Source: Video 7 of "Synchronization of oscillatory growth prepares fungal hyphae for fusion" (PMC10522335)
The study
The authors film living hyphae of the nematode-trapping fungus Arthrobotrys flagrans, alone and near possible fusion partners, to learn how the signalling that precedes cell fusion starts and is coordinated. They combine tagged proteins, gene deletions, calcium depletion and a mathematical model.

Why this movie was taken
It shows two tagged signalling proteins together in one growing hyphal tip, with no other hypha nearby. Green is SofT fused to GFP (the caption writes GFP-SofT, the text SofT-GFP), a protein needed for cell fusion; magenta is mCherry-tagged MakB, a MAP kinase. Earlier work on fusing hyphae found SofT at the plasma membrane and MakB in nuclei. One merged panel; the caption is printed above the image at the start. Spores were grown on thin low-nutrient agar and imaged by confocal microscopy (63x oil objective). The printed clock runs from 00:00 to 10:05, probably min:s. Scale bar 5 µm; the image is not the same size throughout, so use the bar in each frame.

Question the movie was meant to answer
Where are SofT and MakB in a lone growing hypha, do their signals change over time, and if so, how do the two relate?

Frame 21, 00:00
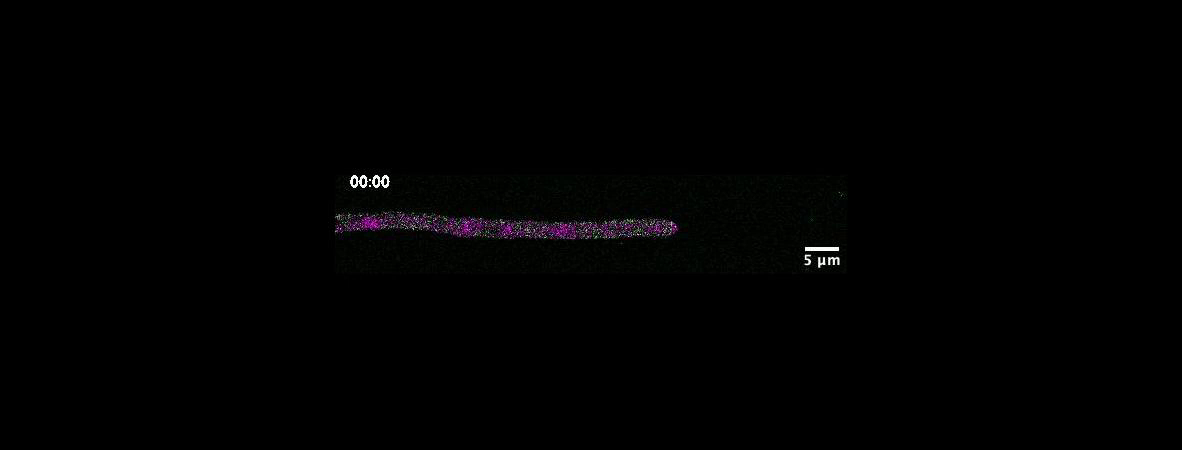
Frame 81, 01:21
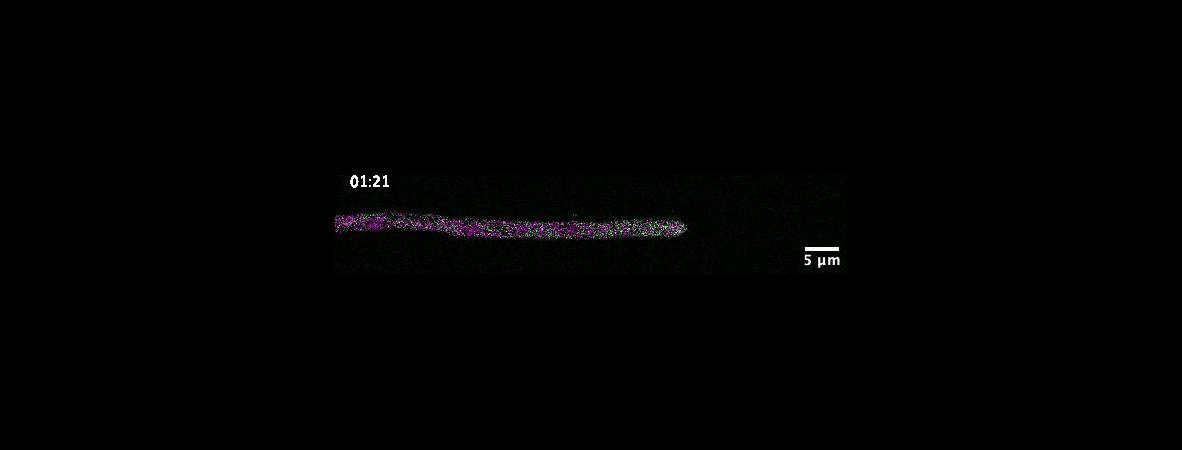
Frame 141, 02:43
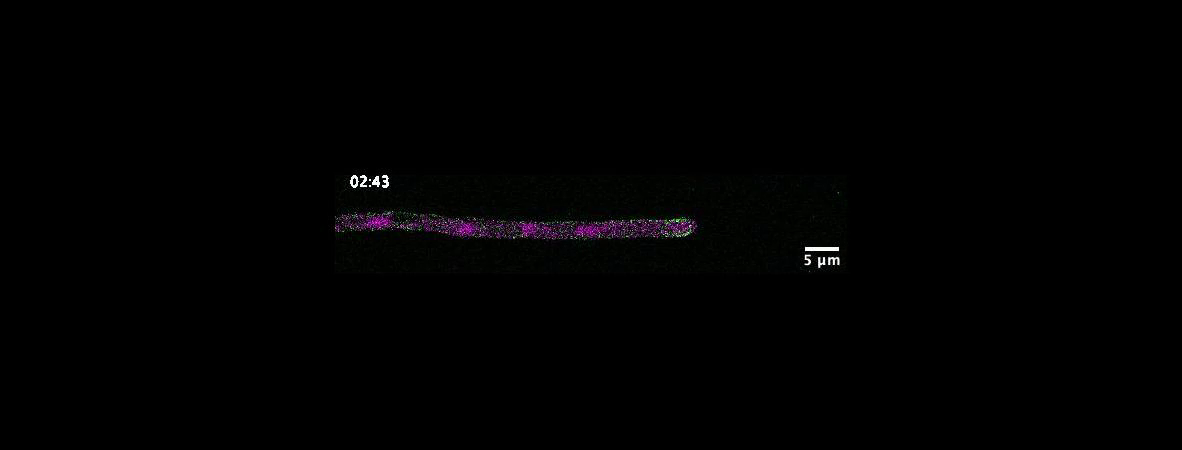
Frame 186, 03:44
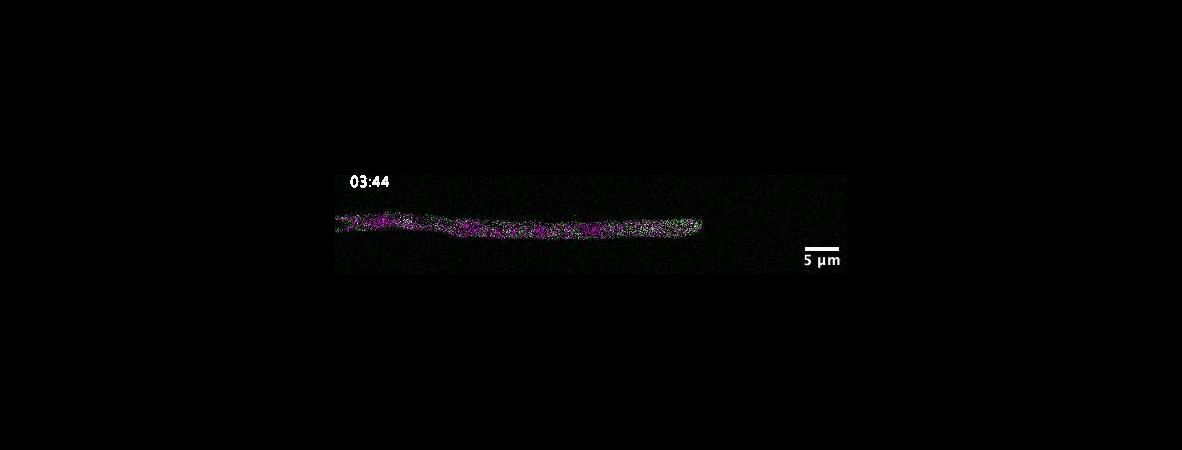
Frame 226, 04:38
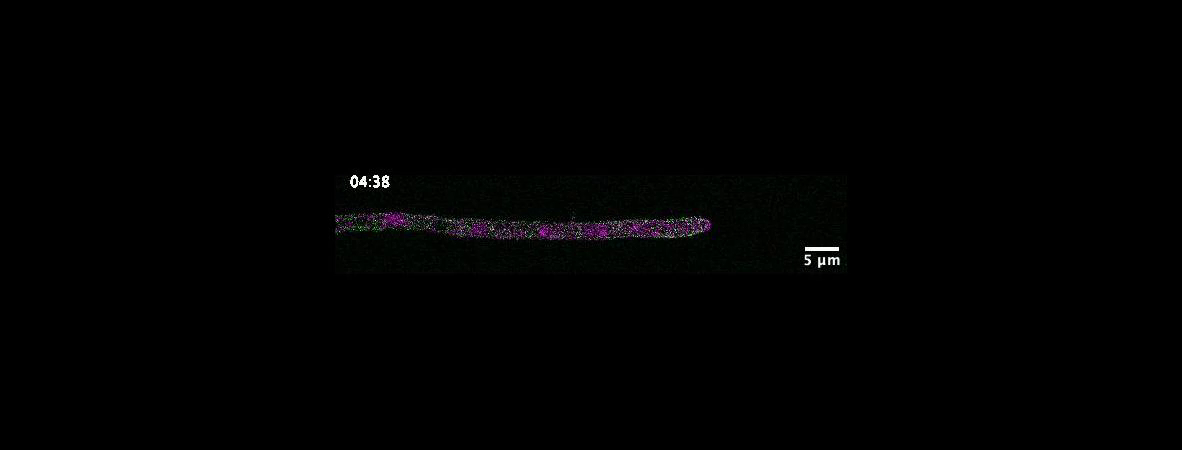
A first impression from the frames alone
MakB visits the extreme apex shortly before SofT fills the neighbouring flanks. The frames show a small MakB cap at 00:00, 04:38 and 09:11, and weaker visits near 02:30 and 07:15; SofT's flank outline is usually full about 20 s after the clear caps, and the cap fades while SofT remains. The proteins share the tip in adjoining zones. Inference: MakB at the apex could help trigger SofT binding, or the apex and subapical collar could be separate membrane domains read by one upstream signal. The order fails or is unclear at 07:15, when SofT was already binding, so confidence is moderate.

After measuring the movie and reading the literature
A kinase faintly brightens tips before SofT binds
In three lone fungal hyphae the kinase MakB tends to brighten faintly at the tip about 14-27 seconds before it gathers in the nuclei (and, in the two hyphae where SofT could be seen, before SofT coats the sides behind the tip), in 12 of 15 cycles by one measure, but a change of tip shape is not excluded and no cause was tested.

First, what is missing: no movie shows a free red protein or blocks MakB. A change of tip shape therefore cannot be excluded, and no cause is tested.

A lone Arthrobotrys hypha cycles about every 135 s. In video 7, SofT leaves the cytoplasm and coats the flanks behind the dome five times, sparing the apex, while MakB gathers in nuclei at the same moment. This is the source paper's result, measured from a flank region and a nucleus (Figure 3d,e).

The first reader saw MakB at the extreme apex shortly before SofT. In the magenta channel alone, the apical shell relative to the hypha behind leads SofT by about 20 s (r=0.65, p=0.006), and the detrended average shows a crescent 34-13 s before SofT. Cycle by cycle it is weaker. An own-edge test is positive in 4 of 5 cycles, but only 2 of 4 testable cycles rise above their own earlier baseline, raw apical MakB gives p=0.087, and the 428 s SofT peak has no cap before it.

The order recurs. In video 6, with no green protein, the MakB cap precedes nuclear accumulation by 20 s (r=0.69, p=0.005), 4 of 4 cycles, although cap over lumen gives p=0.105. In the first 16 min of video 8 it leads SofT by 20 s (r=0.55, p=0.010), 4 of 6 cycles, after I repaired a segmentation that had first shown nothing. Altogether 12 of 15 cycles in three hyphae are positive. In minutes 16-37 of video 8 no lead was found.

Two parts of the reading are cut back. MakB is not shown to be confined to the apex: a flank rim brightens too, and apex over flank is not significant. 'Adjoining zones' describes SofT better than MakB. And geometry remains live: the outline widens by about 0.4 µm in both channels, and SofT shows an apex-over-lumen rise in video 7. Raw MakB in videos 6 and 8, and the lack of a SofT rise in video 8, argue against geometry as the whole answer.

I favour a real but weak tip-cortex stage of MakB (about 50%). That MakB triggers SofT is untested. A link to growth is inconsistent.

The source paper calls the proteins in phase and, in the text and figures I read, measures MakB only as nuclear. Neurospora MAK-2 and SO alternate at tips, but between partners over about 8 min. What remains new is a faint lead within one lone tip: a new case of a known kind.

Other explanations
1. Cyclic change of tip shape, focus or lumen exclusion brightens the rim for any diffusible protein: about 35%, not excluded. For: half-max width rises in both channels (MakB 2.2 to 2.6 µm, SofT 2.2 to 2.7 µm); SofT apex/lumen also rises in video 7. Against: raw apical MakB leads the nuclear phase in videos 6 and 8; SofT lacks the rise in video 8. Needs free mCherry: no such movie.
2. SofT leaving the apex in a merged display, or crosstalk: about 5%. Against: magenta channel measured alone; repeats in video 6, which has no GFP.
3. Chance: about 10% for the lead as a whole, likely for faint single visits such as 07:15. Against: surrogate tests in three hyphae.
4. MakB at the apex triggers SofT: under 10%; untested, and 1 of 5 SofT episodes in video 7 has no cap before it.
5. Nuclear import lowers the cytosolic denominator: low. Against: the cap precedes import, and raw cap leads in videos 6 and 8.

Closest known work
Nearest: PMC10522335 (source; opened): same hyphae; flank SofT and nuclear MakB in phase. Left as new: a weak tip-cortex MakB rise about 14-27 s earlier.
PMC13075794 (passages opened): Neurospora MAK-2 and SO alternate at the membrane in antiphase, 'never simultaneously recruited to the same tip', in interacting cells; EOP-1 alone oscillates in isolated cells. Same: MAPK and SO reach one tip at different times. Differs: needs a partner, about 8 min cycle.
PMC4238974 (passages opened): MAK-2, MEK-2, NRC-1 and HAM-5 oscillate to fusing tips; isolated germlings show MAK-2 in nucleus, cytoplasm and puncta.
PMC12387980 (abstract only): apical cap and subapical endocytic collar. PMC6453484, PMC8733638 (abstracts only). Haj Hammadeh 2022 and a Neurospora MAPK-dynamics paper were searched for and not found, so not read; they could contain this result.

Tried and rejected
First tip crop missed the hypha. First video 8 segmentation merged a bead and clipped the tip: no lead (cap/far p=0.86). Redone with the bead masked after seeing that null, so the video 8 result is not blind; its 0-16 min window also runs about 3 min past the paper's monologue bracket. Apex-only recruitment not supported. Raw flank MakB: no lead. Minutes 16-37 of video 8: cap/far p=0.895, cap/lumen p=0.525 against SofT; nuclear contrast still tracks SofT (r=0.64), so the timing reference works there while the cap signal does not. Event-wise cap timing in videos 6 and 8 found 10 of 10 maxima before the reference, but the search window was longer before than after, so I do not count it. Video 4 ChsB comparator: 28 s sampling, bleaching, unstable segmentation; unusable. Extension speed as driver: inconsistent.

